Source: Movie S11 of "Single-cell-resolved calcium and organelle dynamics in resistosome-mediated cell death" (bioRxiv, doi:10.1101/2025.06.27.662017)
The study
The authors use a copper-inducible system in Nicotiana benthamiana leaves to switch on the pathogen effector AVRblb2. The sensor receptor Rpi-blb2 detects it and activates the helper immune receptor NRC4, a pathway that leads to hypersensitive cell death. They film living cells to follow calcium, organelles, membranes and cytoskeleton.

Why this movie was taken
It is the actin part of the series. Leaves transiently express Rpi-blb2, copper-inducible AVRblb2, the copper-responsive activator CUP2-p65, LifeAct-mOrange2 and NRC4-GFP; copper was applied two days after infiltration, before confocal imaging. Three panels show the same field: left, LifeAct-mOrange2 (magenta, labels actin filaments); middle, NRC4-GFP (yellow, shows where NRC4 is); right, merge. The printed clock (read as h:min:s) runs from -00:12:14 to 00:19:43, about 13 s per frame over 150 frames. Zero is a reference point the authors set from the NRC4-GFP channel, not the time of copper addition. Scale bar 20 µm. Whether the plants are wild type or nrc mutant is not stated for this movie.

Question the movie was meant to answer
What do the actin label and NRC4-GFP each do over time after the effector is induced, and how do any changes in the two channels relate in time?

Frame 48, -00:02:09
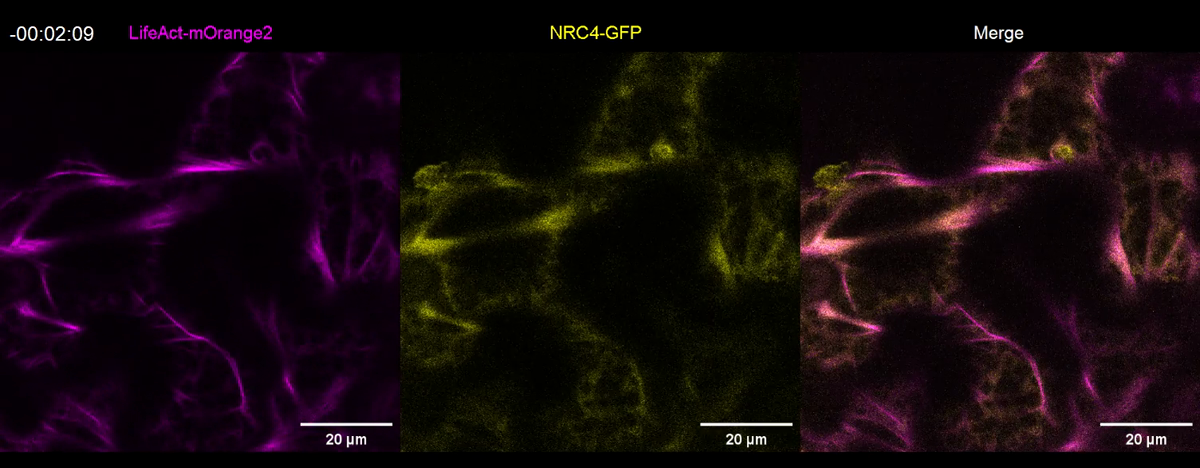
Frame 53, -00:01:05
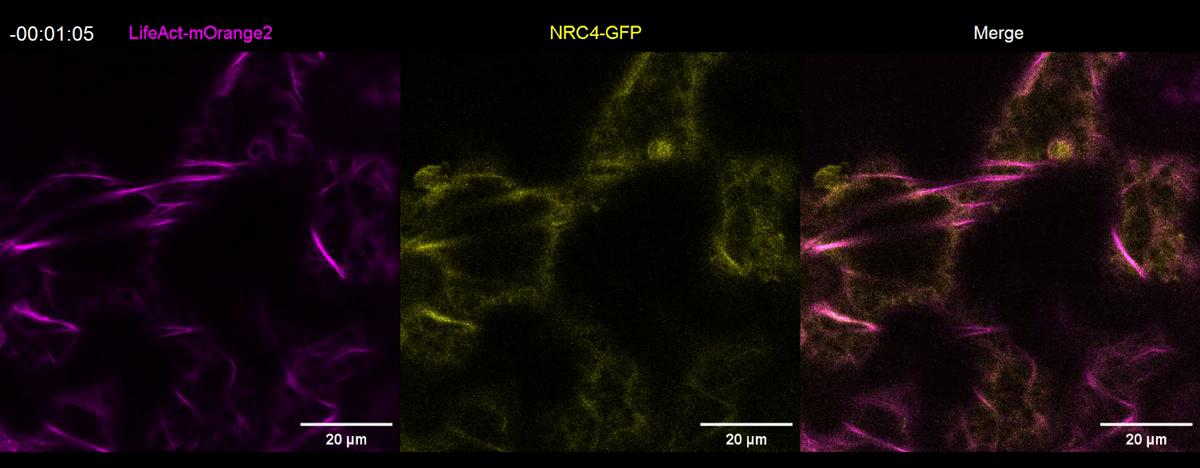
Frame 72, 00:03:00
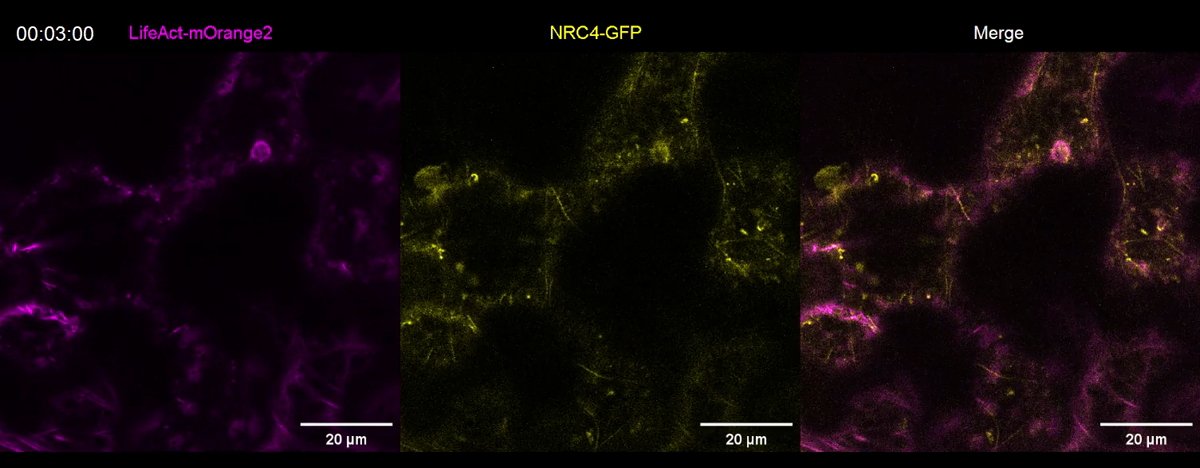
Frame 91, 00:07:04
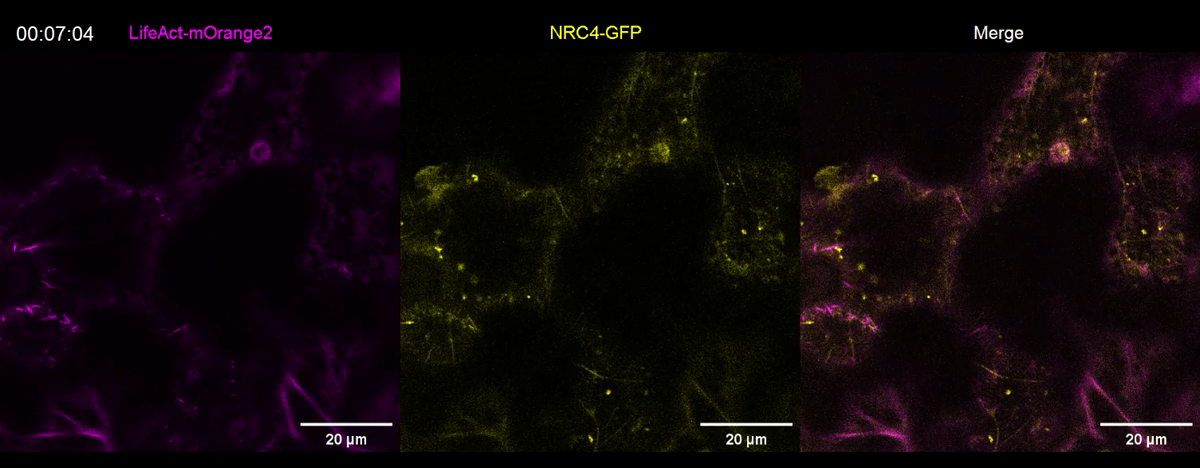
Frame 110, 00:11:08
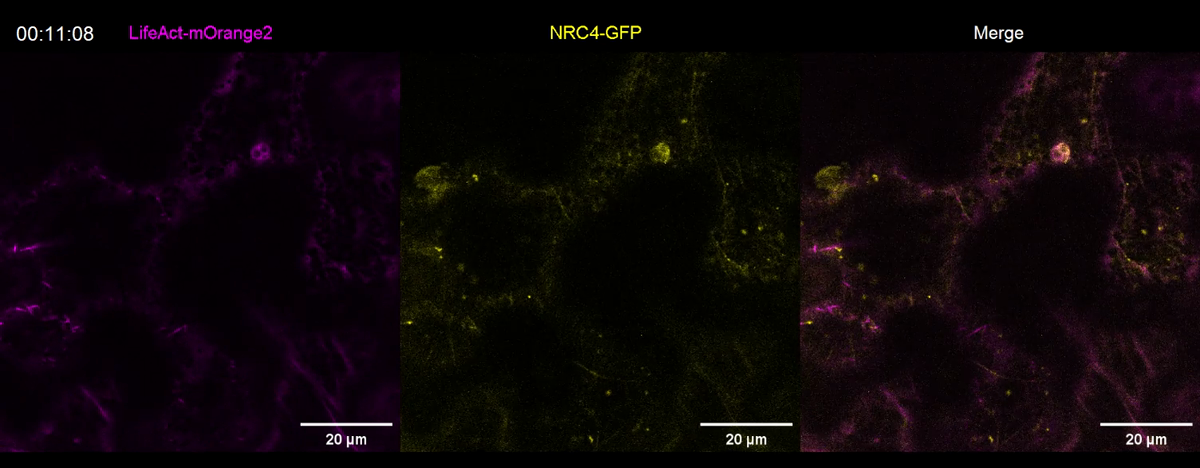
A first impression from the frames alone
Straight NRC4 filaments, some roughly parallel, appear as actin is lost. Seen: beyond the margin line, several thin, straight NRC4-GFP filaments appear by 00:25-03:00, some roughly parallel in the upper cell, others radiating in the lower-left lobe and one long filament in the lower strand. They differ from the earlier actin cables in position and straightness, and hardly move for minutes. Inference: the layout resembles cortical microtubules, and the notes recall similar filaments in the study's microtubule movie as that label vanishes. NRC4 polymers or collapsed ER tubules remain possible. The background describes no filamentous NRC4.

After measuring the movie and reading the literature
Immune receptor threads reappear along former microtubule tracks
When the immune receptor NRC4 switches on and actin cables collapse, thin stationary NRC4 threads appear; in the one microtubule-labelled cell where threads formed they lay largely on earlier microtubule tracks, and the authors already report both the threads and this match.

The threads are real, and the authors already report them. Their link to microtubules cannot be tested in this movie, because it carries no microtubule label.

In the actin movie NRC4-GFP starts as moving cytoplasm, partly along actin cables. Around clock zero thin GFP lines appear at the right margin and in the right and left lobes, later in the lower-left lobe and lower strand. All nine lines chosen by eye gain contrast, on average from about 5 to 22-24, with the half-rise near frame 59, and shift sideways by no more than 0.22 um up to frame 115 while fading. LifeAct ridge signal half-falls about three frames earlier. Mostly these are not old cables: LifeAct before collapse correlates 0.16 with later GFP, against 0.63 for both channels in the same earlier frames. Against this reading, only three of nine lines exceed the 95th percentile of a contaminated random-segment test, some lines coincide with cables or edges, and residual LifeAct matches the later GFP slightly above chance. Several lines bend or cross, so 'straight and parallel' is generous.

Movie S13 tests the microtubule guess, in one cell. After drift correction, 77% of thread length lies on the earlier MAP4 pattern, against 38 +/- 4% for shifted copies, and threads cover about 41% of that pattern. GFP rises on shared tracks as MAP4 vanishes, which argues against bleed-through. The offset was chosen for best match; an uncorrected pass was weaker. Extending this to the actin movie is inference.

Threads are clear in S3 and S13 but not in S12 or S14: two of four other wild-type movies. Only one of two MAP4-labelled movies shows them, so labelled microtubules do not guarantee threads. The one NRC4-3A movie shows puncta only. ER collapse fits poorly but rests on one movie; free polymers remain possible.

The paper describes filament-like structures, their immobility and their absence in NRC4-3A, and says filaments 'arose in regions that previously had been occupied by microtubules'. Fig. 2B, Fig. 5A (this movie) and Fig. S9 show them. Elsewhere, activated NRC2 forms membrane puncta and NRC2 makes filaments in vitro. Eight searches returned no other NLR threads on microtubule tracks, but the earlier NRC4 paper was not read.

Still open: does NRC4 coat surviving microtubules and displace the marker, or fill tracks after depolymerisation? An independent tubulin label or drug treatment before induction would tell. What I add is one overlap number and a time order, so interest is low.

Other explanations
For the S11 threads. 1. Collapsed ER tubules or membrane folds, about 12%. For: no ER or membrane marker in S11, the plasma-membrane movies (S15, S16) were not opened, and S13 later turns reticular. Against: in S14 the ER becomes round vesicles with no clear NRC4 threads, one movie only and without threads to compare. 2. Free NRC4 polymers unrelated to microtubules, about 12%. For: related NRC2 forms filaments in vitro; in S13 roughly a quarter of thread length was off the MAP4 skeleton. Against: the S13 match. 3. Residual NRC4 on actin cables, about 8%. For: partial coincidences and above-chance residual correlation of 0.18. Against: 0.16 against 0.63 control, and weak LifeAct on the lines just before collapse. 4. Artefact (focus, drift, bleed-through, scaling), about 3%. Against: no drift, fixed lines, and whole-field GFP mean falls while the lines rise.

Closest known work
Nearest: the source preprint 10.1101/2025.06.27.662017 (opened, passages and figures), same phenomenon, same movies, same microtubule suggestion; left as new is only the overlap number and time order in one cell. PMC9975940 (opened, passages): activated NRC2 goes to plasma-membrane puncta; no cytoskeletal threads in the passages returned; it cites Duggan 2021 on NRC4, which my search did not return and I did not read. PMC11338831 (opened, passages): tomato NRC2 filaments in vitro when concentrated; not in cells, not an activated resistosome. PMC12310787 (opened, passages): metacaspase 5 on microtubules in a hypersensitive-response context; different protein. PMC10410763 (abstract only): NRG1 at the plasma membrane.

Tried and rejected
First S13 correlation (r about 0.84) was invalid because its mask included the scale bar. The second pass, small mask and no drift correction, gave 58% against 29 +/- 9% (maximum 58%), so it did not clear every shifted copy; replaced by a check. The random-segment null in S11 is contaminated and only 3 of 9 lines pass it. Two scripts failed for technical reasons. The weak MAP4-GFP match before activation was not pursued. No orientation statistic for 'parallel'. S12 and S14 were judged by eye on averaged frames, not with a filament count.

